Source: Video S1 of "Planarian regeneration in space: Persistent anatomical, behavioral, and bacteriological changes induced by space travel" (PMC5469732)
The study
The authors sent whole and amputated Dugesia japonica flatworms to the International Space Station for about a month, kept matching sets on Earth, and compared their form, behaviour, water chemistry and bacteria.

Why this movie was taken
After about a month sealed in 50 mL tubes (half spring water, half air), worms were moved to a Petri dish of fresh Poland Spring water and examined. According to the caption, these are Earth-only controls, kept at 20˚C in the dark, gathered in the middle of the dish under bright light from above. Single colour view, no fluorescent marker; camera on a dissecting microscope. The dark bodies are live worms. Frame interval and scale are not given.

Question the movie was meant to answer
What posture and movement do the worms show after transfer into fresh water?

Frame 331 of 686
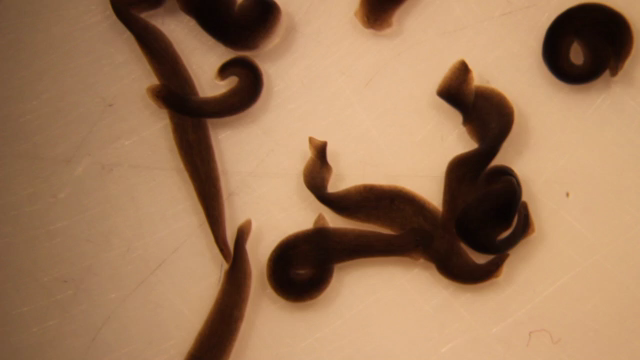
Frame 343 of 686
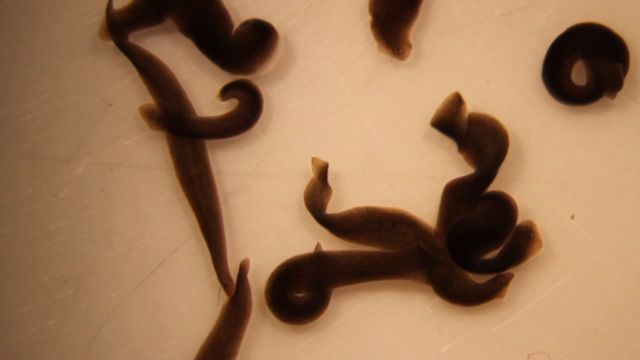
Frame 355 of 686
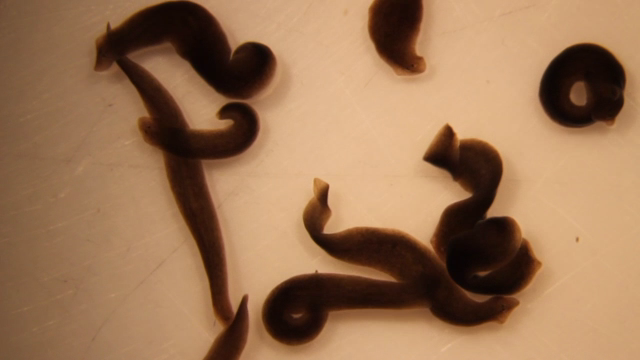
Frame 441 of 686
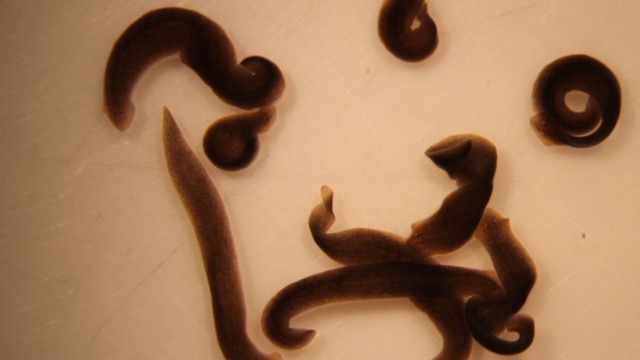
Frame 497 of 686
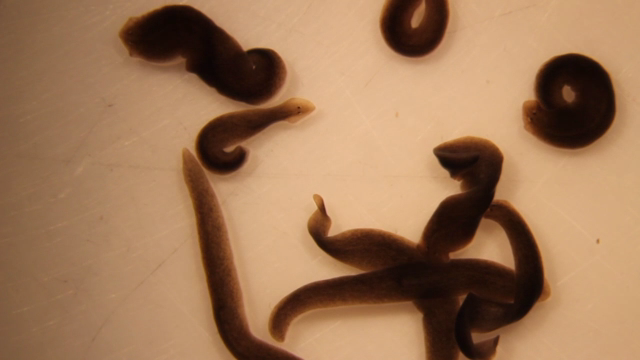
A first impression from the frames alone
A closed coil appears to circle in one direction on its own body. The head or pale margin appears at successive points round the rim. In the view these run clockwise: low on the outer side (343), bottom (391-411), toward the cluster (441-497), then the upper outer side (567-631), with a small pale spot at the bottom by 685. The disc stays closed or nearly so. A worm merely held in contraction should not show its head travelling round in a constant order. My inference is that ventral cilia keep gliding while one-sided longitudinal muscle locks the curvature, so the worm glides along a closed path. Curling would then be a steering failure rather than a loss of propulsion. The notes call it partly circling, but not one-way or sustained.

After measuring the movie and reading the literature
Coiled flatworms glide round their own loops
A flatworm just moved to fresh water stays rolled into a nearly closed coil while its head and body keep sliding round that coil for a little more than one full turn, and other worms in the same dish slide through loops too, one of them in the opposite direction.

The movie shows flatworms kept on Earth, just after transfer to fresh water. One of them, apart from the tangle, rolls into a disc and stays nearly closed. The first reader suspected that it was travelling round its own body. That is correct.

With the coil held centred, the head can be followed clockwise from lower right, along the bottom and left side, over the top, and back past the lower right. It covers about 415 degrees between frames 333 and 685, with no backward step above 10 degrees. Eyespots identify it on two long stretches. The advance is uneven, with a long pause at the upper right.

The important test is whether the body moves too. Pigment streaks round the disc drift clockwise. At the rim, 70 of 86 usable sectors go clockwise and 7 the other way; synthetic still and rotating copies were read correctly. Against this, part of the inner coil stood still or ran backward early on, and some windows were too dark to read. During the head's pause the body texture kept circulating, so this is not a disc spun by the water.

The ring worm is not special. Texture also flows through loops in three other worms, and weakly in a fourth. One is especially informative: its head leaves in a straight line while its body keeps flowing through the loop and its tail is drawn in. The coil is then a path that the body follows. That fits ordinary forward gliding with a sustained bend, and argues against locked curvature and failed steering: the ring loosens, tightens, and twice pushes its head outward. Cilia as the motor are inferred and untested; muscle may contribute.

Direction is not shared. My first draft counted four clockwise worms of four. A fifth, at the top of the view, turns counterclockwise, with 156 sectors against 9. The clockwise sense belongs to the worm's own turn, and the opposite senses in one dish also speak against a common swirl. A coiled tail end in a sixth worm did not circulate.

In the space-worm movie the same detector found no closed coils in 107 frames, against 39 of 69 here, though frame intervals are unknown. Figure 3C matches that movie, so a file swap is unlikely. The paper contrasts moving controls with curled, still space worms and does not describe controls coiling while moving. A review lists coils and spirals as postures; I found no account of flow through a coil, but searches covered titles and abstracts only. The modest lesson is that 'curled' and 'immobile' should be scored separately.

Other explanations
1. Held contraction with only the head poking out (3%): against it, body texture moves with the head. For it, part of the inner coil is still at 333-393.
2. Passive spin by water or handling (4%): head and texture move at different rates at 553-629; two worms in the same frames circulate in opposite senses (ring cw and top-centre ccw), which one common swirl would not give. The drift itself is real.
3. Muscular rolling or squirming (15%): dark coils may be worms partly on edge in a ventral curl, driven by muscle. Uneven head advance favours some muscle input; smooth flow in B favours gliding. Not testable here.
4. Head misread where hidden (3%): 517-547 is faint, but eyespots are clear before and after.
5. S1/S2 swap: Figure 3C, labelled Space, matches the layout of S2, so S1 is very likely the Earth control.

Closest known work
Nearest opened: PMC4895328 (passage), a review listing a C-shape also called banana curl or coil, screw-like spiralling, and snake-like motion on the side. Same: coil and spiral postures. Differs: posture classes under chemicals; no body flow through a coil in that passage. Left as new: a measured flow of head and body through a nearly closed coil, over one turn in one worm.
PMC5469732 (source, passages opened): same movie; moving controls against curled, still space worms; no coil circling.
PMC10332155 (opened): D. japonica corkscrews and C-shapes under a herbicide formulation; posture only.
PMC4635015 (opened): D. japonica moves straight ahead with head wigwags; no closed coils in the passages read.
PMC11879593 (opened): anterior stimulation makes D. japonica turn; no coils in the passages read.
PMC10078920, PMC4154299 (opened): locomotion defects; no match.
PMC4799839 (abstract only): ventral cilia drive gliding.
Classical circus movements after one-sided injury are a lead from memory, not tested.

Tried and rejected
Shared handedness: my first count of 4 of 4 clockwise left out a fifth loop; that one is counterclockwise, so the idea is dropped. Background phase correlation to remove drift: it locked on fixed scratches. Texture-based centring: failed its control on worm B, replaced by outline centring. Angular shear between radii as a test of gliding against rigid rotation: overlapping layers too mixed. Inner texture of worm D: too few sectors. Speed in mm/s: no frame interval or scale.

